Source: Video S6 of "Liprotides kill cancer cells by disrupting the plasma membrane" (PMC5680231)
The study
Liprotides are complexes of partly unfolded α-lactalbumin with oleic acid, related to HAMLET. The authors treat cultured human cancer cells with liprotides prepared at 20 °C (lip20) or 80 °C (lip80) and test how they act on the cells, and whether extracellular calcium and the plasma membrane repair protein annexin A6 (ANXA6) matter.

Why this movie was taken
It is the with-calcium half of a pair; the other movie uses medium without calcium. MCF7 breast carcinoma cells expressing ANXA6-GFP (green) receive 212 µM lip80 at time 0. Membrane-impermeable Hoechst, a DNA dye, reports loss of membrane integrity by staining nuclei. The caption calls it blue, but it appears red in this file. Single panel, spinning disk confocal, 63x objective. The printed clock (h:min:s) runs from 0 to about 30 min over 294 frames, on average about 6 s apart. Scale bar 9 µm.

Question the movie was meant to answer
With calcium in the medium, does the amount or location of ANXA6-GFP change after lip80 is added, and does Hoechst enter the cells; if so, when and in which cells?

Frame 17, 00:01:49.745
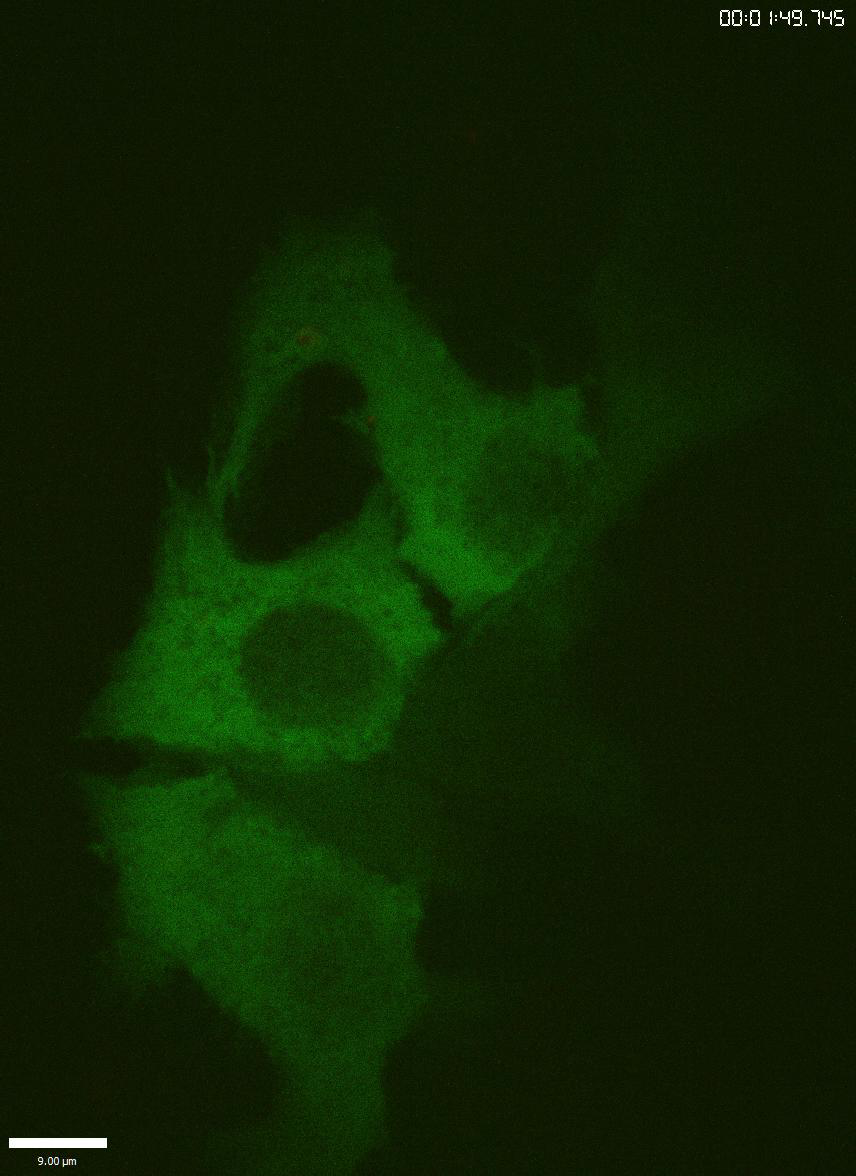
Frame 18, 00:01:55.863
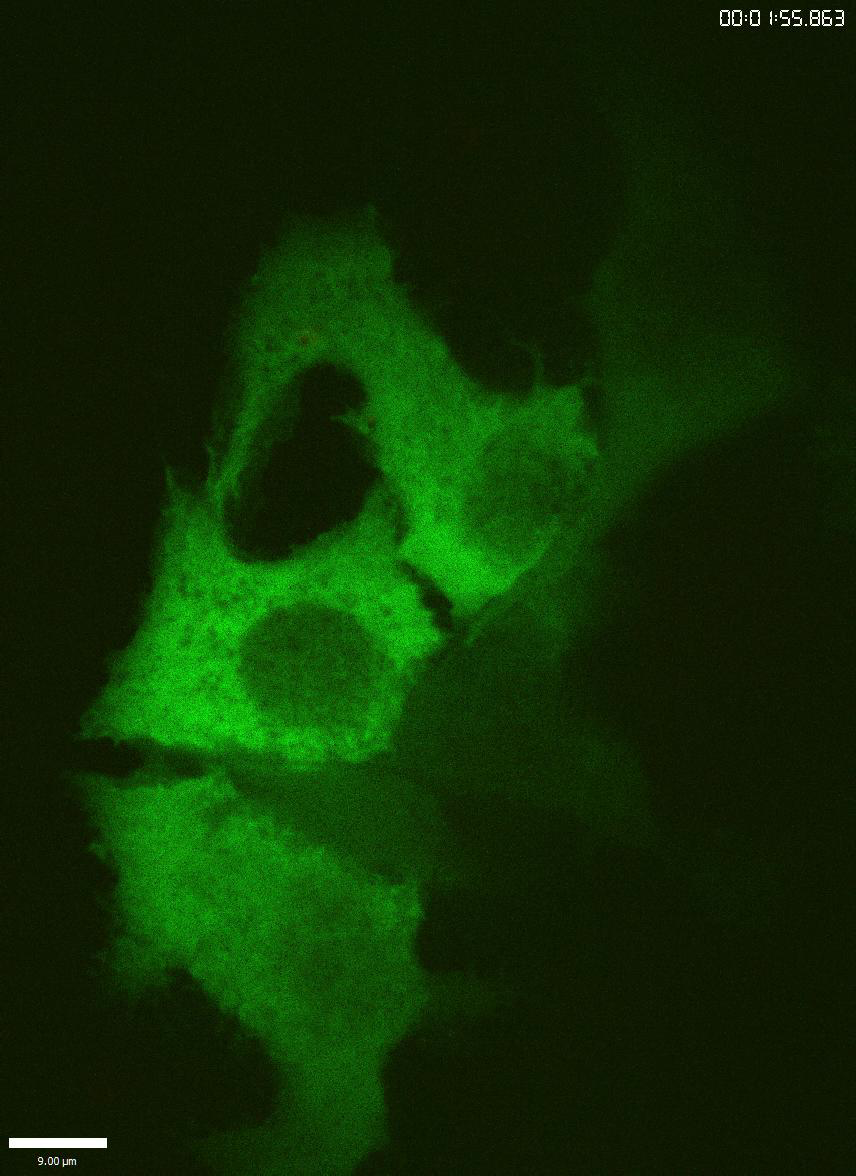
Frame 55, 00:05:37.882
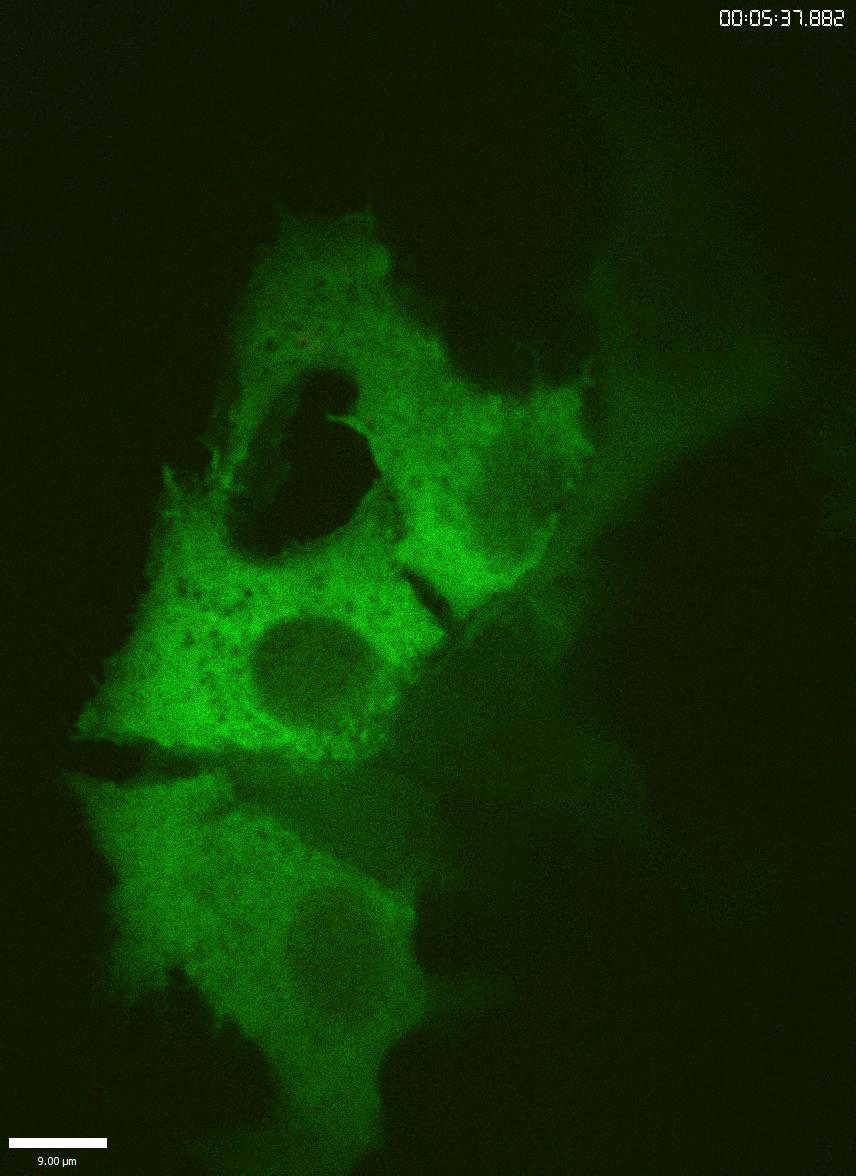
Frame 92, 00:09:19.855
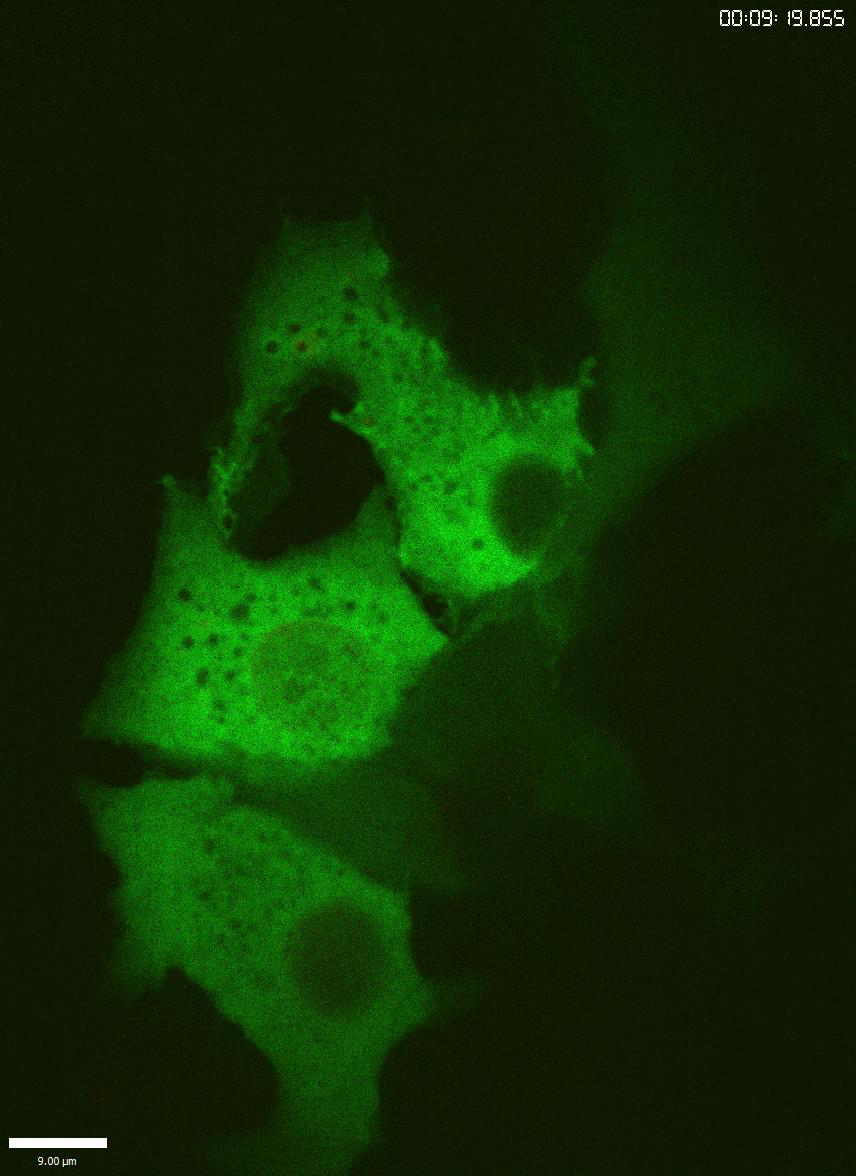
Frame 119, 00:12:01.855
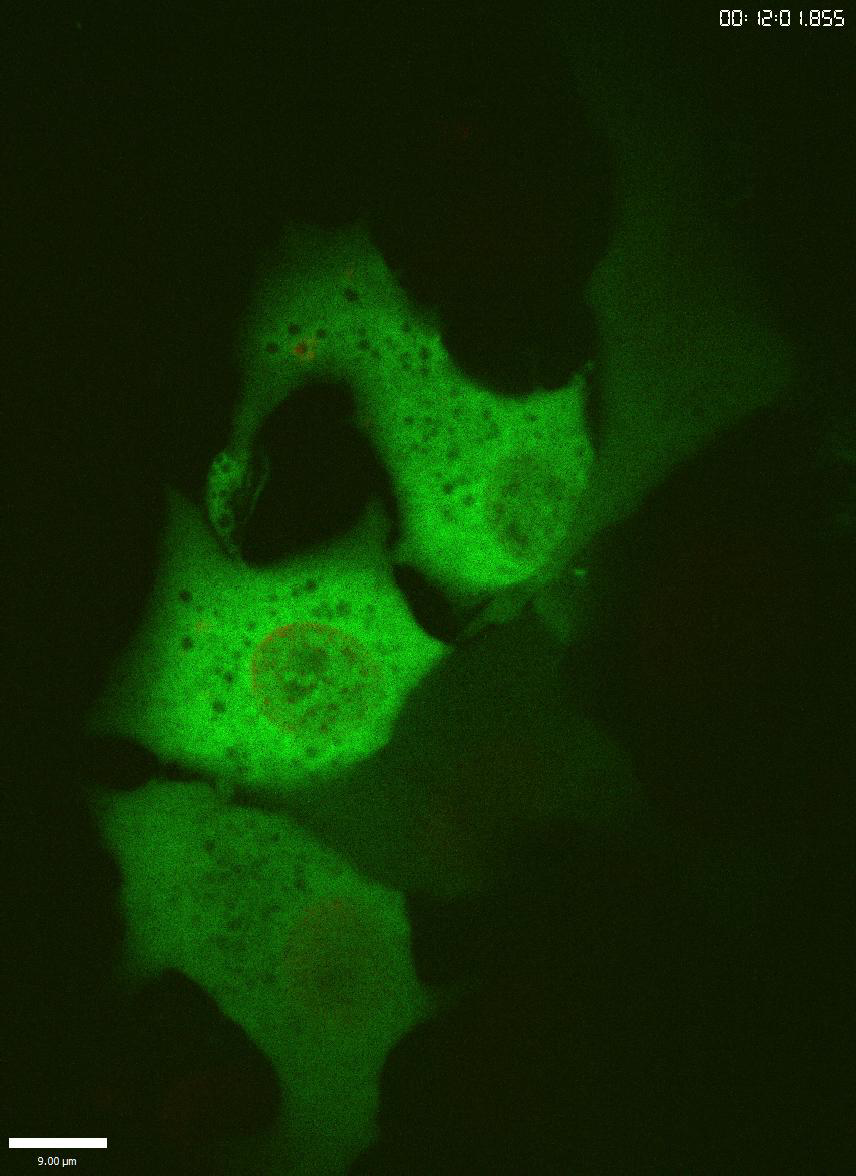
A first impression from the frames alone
The nuclear barrier to ANXA6 collapses in single steps, cell by cell, long before any plasma membrane recruitment. Seen: each dark nucleus fills almost to cytosolic level within about 20 s to 1 min. The order is middle cell from 6:02, dim neighbour about 9:00, lowest cell by 10:02, upper cell mostly by 10:14. The cytosol dims alongside and no focal jet or nuclear bleb is visible. Known: a fusion of about 100 kDa should not pass intact pores readily. Inference: even filling over tens of seconds is slow for free diffusion through a large tear, so it fits many pores becoming leaky or many small envelope defects. The background expects plasma membrane damage, not early loss of nuclear compartmentation. The notes report that it also happens without calcium in the medium.

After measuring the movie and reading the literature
Nuclei leak minutes before dying cells burst
In 8 of 8 measured cancer cells (two movies) treated with a protein–oleic acid complex, a large protein normally kept out of the nucleus entered it within seconds to about a minute, 6 to 10 minutes after treatment and well before any of these cells moved it to the surface or lost it.

Missing tests first: no inert reporter of similar size, untreated ANXA6-GFP cells, z-stack or pore marker exists here, so cause and route are untested.

Annexin A6-GFP (about 100 kDa) is normally kept out of the nucleus. In Video S6 nuclei start as dark discs. After lip80 the cells retract, nuclei grow rounder and darker, and vacuoles appear. Then each nucleus fills: the middle cell at 6:18 over about half a minute, the right dim neighbour at 9:04, and the lowest, lower dim and upper cells between 9:49 and 10:03, each in a few frames (images). That is 5 of 5 cells. In Video S7, without medium calcium, it is 3 of 3, between about 7 and 9 minutes. Medium calcium is therefore not required; internal calcium may matter.

Filled S6 nuclei show dark nucleoli and, in the middle cell, a sharp Hoechst rim in the same plane, so focus does not explain the filling. The barrier also stays open outwards: when annexin later binds membranes, the nuclear pool drains in 2 of 2 recruited cells measured, while the unrecruited lowest cell stays level. In S7, 3 of 3 nuclei empty with their cytosol, though late focus drift weakens this, most for the left cell.

Measurements against a simple reading: total GFP around two cells dips by about 10% at the step; S6 ratios drift down afterwards; one S7 nucleus slightly exceeds its cytosol; and S7 has refocus and brightness jumps, one just before the right cell's step.

Two parts of the interpretation fail. Even filling does not favour leaky pores over a tear, because mixing inside a nucleus is faster than the 6 s frame interval (inference). And Hoechst already creeps in before the step in 3 of 3 nuclei measured, so some plasma membrane leak comes first. Annexin recruitment (3 cells in S6) or emptying (3 in S7) follows the nuclear step by about 9-19 minutes. The lowest S6 cell shows no recruitment by 30 minutes.

The source text passages discuss plasma membrane events only; Figure 5c,d prints dark nuclei at 0 min and filled nuclei at 15 min without comment. Nearest known is early nuclear leakiness to a 104 kDa reporter in apoptosis. New here are the liprotide trigger and the abrupt step timed against later events. I judge it a real, repeated, unremarked new case of a known phenomenon, mechanism open. A 100 kDa inert reporter at one frame per second, with lip80, oleate alone and vehicle, would settle most of it.

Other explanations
1. Focus or cell-shape change (about 0.04): may explain the slow darkening and some S7 jumps. Against it for the fill: nucleoli seen inside, Hoechst rim in focus in S6, neighbours stepping at different times in one plane, later drainage. No z-stack.
2. Bleaching, gain or display (<0.01): opposite signs in nucleus and cytosol of one cell.
3. Annexin A6-specific import or nuclear binding (about 0.09): no inert control, and one S7 nucleus slightly exceeds cytosol. Against: other plateaus lie below cytosol, no nuclear structure decorated, fast exit.
4. Calcium-driven annexin movement (about 0.03): occurs without medium calcium and without membrane binding at the time.
5. Cleavage freeing small GFP (about 0.03): most late nuclear signal still drains when annexin binds membranes.
6. Inside the main explanation, undecided and untested: leaky pores versus envelope tears; direct lipid action, energy loss, ion imbalance, internal calcium or phototoxicity.

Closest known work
Nearest: PMC7184752 (opened), review: early caspase-independent leakiness in apoptosis lets a 104 kDa 4xCherry reporter into nuclei. Same: reporter size, direction, early in death. Left as new: the trigger (liprotide), the abrupt single-cell step and its timing against Hoechst entry, annexin recruitment and rupture, with and without medium calcium.
PMC10376917 (opened): 1,6-hexanediol lets a 177 kDa reporter into yeast nuclei. Differs: yeast, not dying.
PMC3189925 (opened): labelled HAMLET-like protein enters MCF7 nuclei. Differs: follows the 14 kDa agent, not a host protein.
PMC8657697 (opened): adenovirus raises nuclear permeability to 70 kDa dextran.
PMC8187399 (opened): alpha1-oleate uptake and DNA breaks; no barrier test in passages read.
PMC5206745, PMC11384698 (abstracts only): calpain and pores/envelope. PMC2826418 (abstract only): HAMLET disturbs membranes.
Ten searches of open-access titles and abstracts found no nuclear barrier loss with HAMLET/liprotides.

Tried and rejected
Focus shift for the S6 fill: rejected. Gain/bleaching: rejected. Entry from one point: none seen at 6 s sampling, which cannot exclude a hole. Hoechst jump at the step: none after bleed-through correction; its rise begins earlier. S3 as inert control: not usable; two small round dim GFP bodies there outlast the surrounding signal (frames 38-44), and if they are nuclei they would argue against rapid emptying, but they cannot be identified at this magnification. Nuclear area: segmentation of the lowest and upper nuclei was unreliable early and is not used. S7 times are interpolated, good to several seconds.

